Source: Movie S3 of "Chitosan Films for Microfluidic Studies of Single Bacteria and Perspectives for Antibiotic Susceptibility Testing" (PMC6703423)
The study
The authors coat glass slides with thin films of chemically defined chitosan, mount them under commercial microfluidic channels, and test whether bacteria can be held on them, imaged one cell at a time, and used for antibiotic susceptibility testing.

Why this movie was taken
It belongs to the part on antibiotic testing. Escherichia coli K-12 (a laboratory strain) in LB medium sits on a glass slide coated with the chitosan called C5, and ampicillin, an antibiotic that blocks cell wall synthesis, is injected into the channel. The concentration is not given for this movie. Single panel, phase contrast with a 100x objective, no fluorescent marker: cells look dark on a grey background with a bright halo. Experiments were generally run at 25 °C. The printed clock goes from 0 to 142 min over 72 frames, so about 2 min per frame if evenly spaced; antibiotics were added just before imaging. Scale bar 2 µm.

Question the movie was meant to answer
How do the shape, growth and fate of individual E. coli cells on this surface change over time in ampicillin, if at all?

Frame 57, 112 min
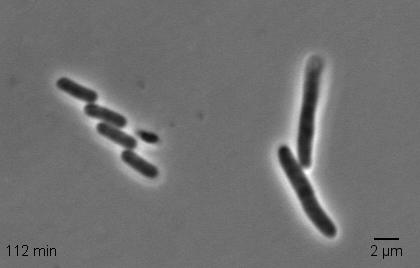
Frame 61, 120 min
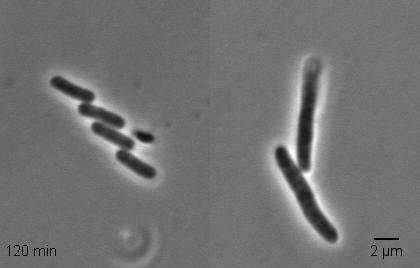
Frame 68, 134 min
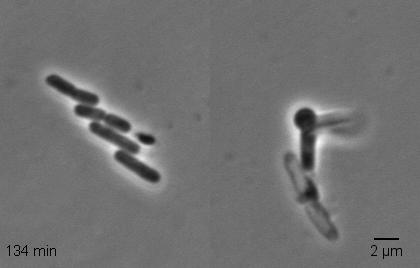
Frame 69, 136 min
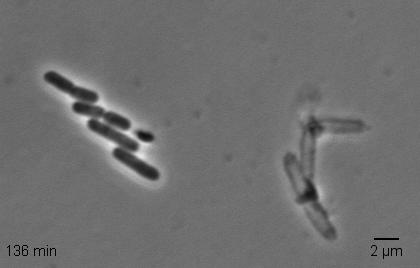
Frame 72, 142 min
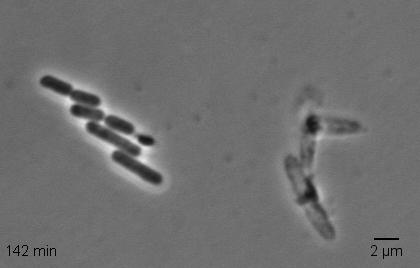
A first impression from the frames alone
Two separated sister filaments fail almost together, after more than two hours of steady elongation. Seen: the sisters slide past each other from about 20 min, so they very probably no longer share cytoplasm. Yet tiny midcell protrusions appear in both at about 126-130 min, both have obvious bulges at 132, and they are empty by 134 and 136 min. Neither clearly slows beforehand; both still lengthen between 120 and 128 min. Known: beta-lactam bulging and lysis times usually vary between cells. Inference: the sisters may share an inherited countdown, such as the age of a stalled division site set at their common birth or equally partitioned PBPs and hydrolases. Alternatively, a shared local event at about 126-132 min (drug pulse, flow or osmotic change) may have triggered both, or one failing cell may have mechanically disturbed its touching sister.

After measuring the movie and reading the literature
Two sister bacteria burst minutes apart
In the one ampicillin-treated pair shown, two touching sister E. coli cells both bulged at midcell in the same two-minute interval and burst one frame apart, but partners in the paper's other antibiotic movie were no more likely than shuffled cells to die within two minutes of each other.

What cannot be tested comes first: the movie shows two treated cells, so whether sisters lyse closer together than strangers in ampicillin, and why, is beyond it.

The event itself is real (1 of 1 treated pair). Two E. coli, apparently sisters just separating as the movie starts, roughly double in length over about 130 minutes. Between 130 and 132 minutes each throws out a bulge near midcell: width jumps from 12.5 to 20.5 pixels in the upper cell and 14 to 18.5 in the lower. The lower is empty at 134 minutes while the upper is still dark and folded at its bulge; the upper is empty at 136. That offset supports two separate compartments. Some measurements go against perfect synchrony and steady growth: the lower midcell was slightly wider from about 118-120 minutes, the upper not; and the upper cell's doubling time lengthens to 163 minutes, though its pole is leaving focus. The protrusions claimed at 126-130 minutes are faint.

The movie must also be read differently. It is two panels joined at column 210: the background steps there by up to 8 grey levels, with changing sign, and the two sides fluctuate nearly independently. The dividing cells on the left are probably the LB control described in Methods and shown in Fig. 3a, so they cannot exclude a shared pulse.

The ertapenem movie is a partial test, in another strain and drug. Of 14 adjacent pairs with a death, 4 die within 2 minutes (29%, against 19-22% shuffled), and 7 by eye differ by 8 minutes or more. Against my reading, the average difference over all 16 pairs is below chance (p = 0.008 by dye, 0.035 by eye); without pairs in which neither cell died it is not (0.084, 0.196). In two four-cell clusters the closest deaths cross the pairs, suggesting place or cluster rather than sisterhood. The no-drug movie shows no lysis in the frames viewed.

The simplest account is similar cells at similar risk, agreeing largely by chance. Bulging then lysis within minutes is published (PMC8372035); newborn sisters briefly share fate after heat (PMC5559607). Lysis of one did not start the other's bulge, since both bulges precede either lysis. A local pulse is not excluded, though the right background shows no focus or texture change. An inherited countdown rests on one pair.

The paper reports septal bulging and lysis near 120 minutes, not synchrony. To decide: many newborn and older sister pairs, touching and not, imaged at seconds against unrelated neighbours in one ampicillin channel.

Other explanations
1. Strict inherited countdown (division-site age, or equally shared PBPs/hydrolases). For: both bulge near midcell; the pair seems to be finishing division at time 0. Against: in S4, 7 of 14 pairs by eye differ by 8 min or more, in a 34-min window; P4 by more than 18, P11 by more than 16, P7b more than 10, P7 more than 8, P13 8-10 min. Not excluded for newborn pairs in ampicillin; not tested. About 10%.
2. Shared local event at 130-132 min (flow, osmotic or drug pulse). For: both bulge in the same interval. Against: no focus or fine-texture change in the right background before lysis and no frame jump; neither would show a purely osmotic change. The left cells cannot argue against it, being a separate panel. Needs a tracer; untested. About 14%.
3. Mechanical triggering. For: they touch. Against: both bulges exist at 132, before either lysis, so lysis of one did not start the other's bulge; it could only have hastened the second lysis. A bulge starting the other within 2 min is not resolved. In S4, touching partners stay intact 8 min (P2) to more than 16 min (P11) after the other dies. About 8%.
4. Still-joined sisters failing as one compartment. Against: sliding poles from about 20 min; one empty while the other is dark at 134. About 2%.
5. Artefact of display or splice: the seam does not cross the pair. About 1%.

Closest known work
Nearest: PMC5559607 (opened by keyword). E. coli sisters after heat shock: freshly formed sisters share fate (21 of 24 pairs), lost within the first tenth of the cell cycle; resuscitation times of surviving sisters correlate (r about 0.50, 140 pairs). Same: newborn sisters respond alike. Differs: heat, survival and regrowth; not beta-lactam lysis time. Left as new here: one pair of separated sisters in ampicillin bulging in the same 2-min interval, which is an anecdote.
PMC8372035 (opened by keyword): cephalexin and ampicillin, bulging in seconds, swelling in minutes, lysis, about 3 min for unshocked cells. Same course; no sister comparison in the passages returned.
PMC10333910 (opened by keyword; abstract): lysis probability rises sigmoidally with filament length; no sister lysis comparison in the passages returned.
PMC7082316 (opened by keyword): cephalexin cells grow to variable lengths, bulge and lyse; no sister timing found.
PMC3527273 (opened by keyword): streptomycin stress in lineages, with inheritance but also divergence of pre-stress sisters. Different drug.
No paper found on correlation of beta-lactam lysis times between separated sisters, in 8 searches of titles and abstracts; absence is not established.

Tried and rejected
Using the left cells as an internal control for an external trigger: rejected, they are a spliced separate panel. Whole-panel registration is contaminated by cell growth and used only to look for a jump. Whole-pair segmentation merged the cells; lengths were re-measured per cell. A first set of S4 crops was misaligned by the sheet title strip and discarded. Disc-based dye onset in S4 can be contaminated by a lysed partner (P4 upper, P10 right), so visual scores were run beside it; visual scoring was done by one reader, not blind. Right-panel background measures rise only once lysis debris appears. Not run: a formal sister-against-cousin test (only three four-cell clusters in S4).

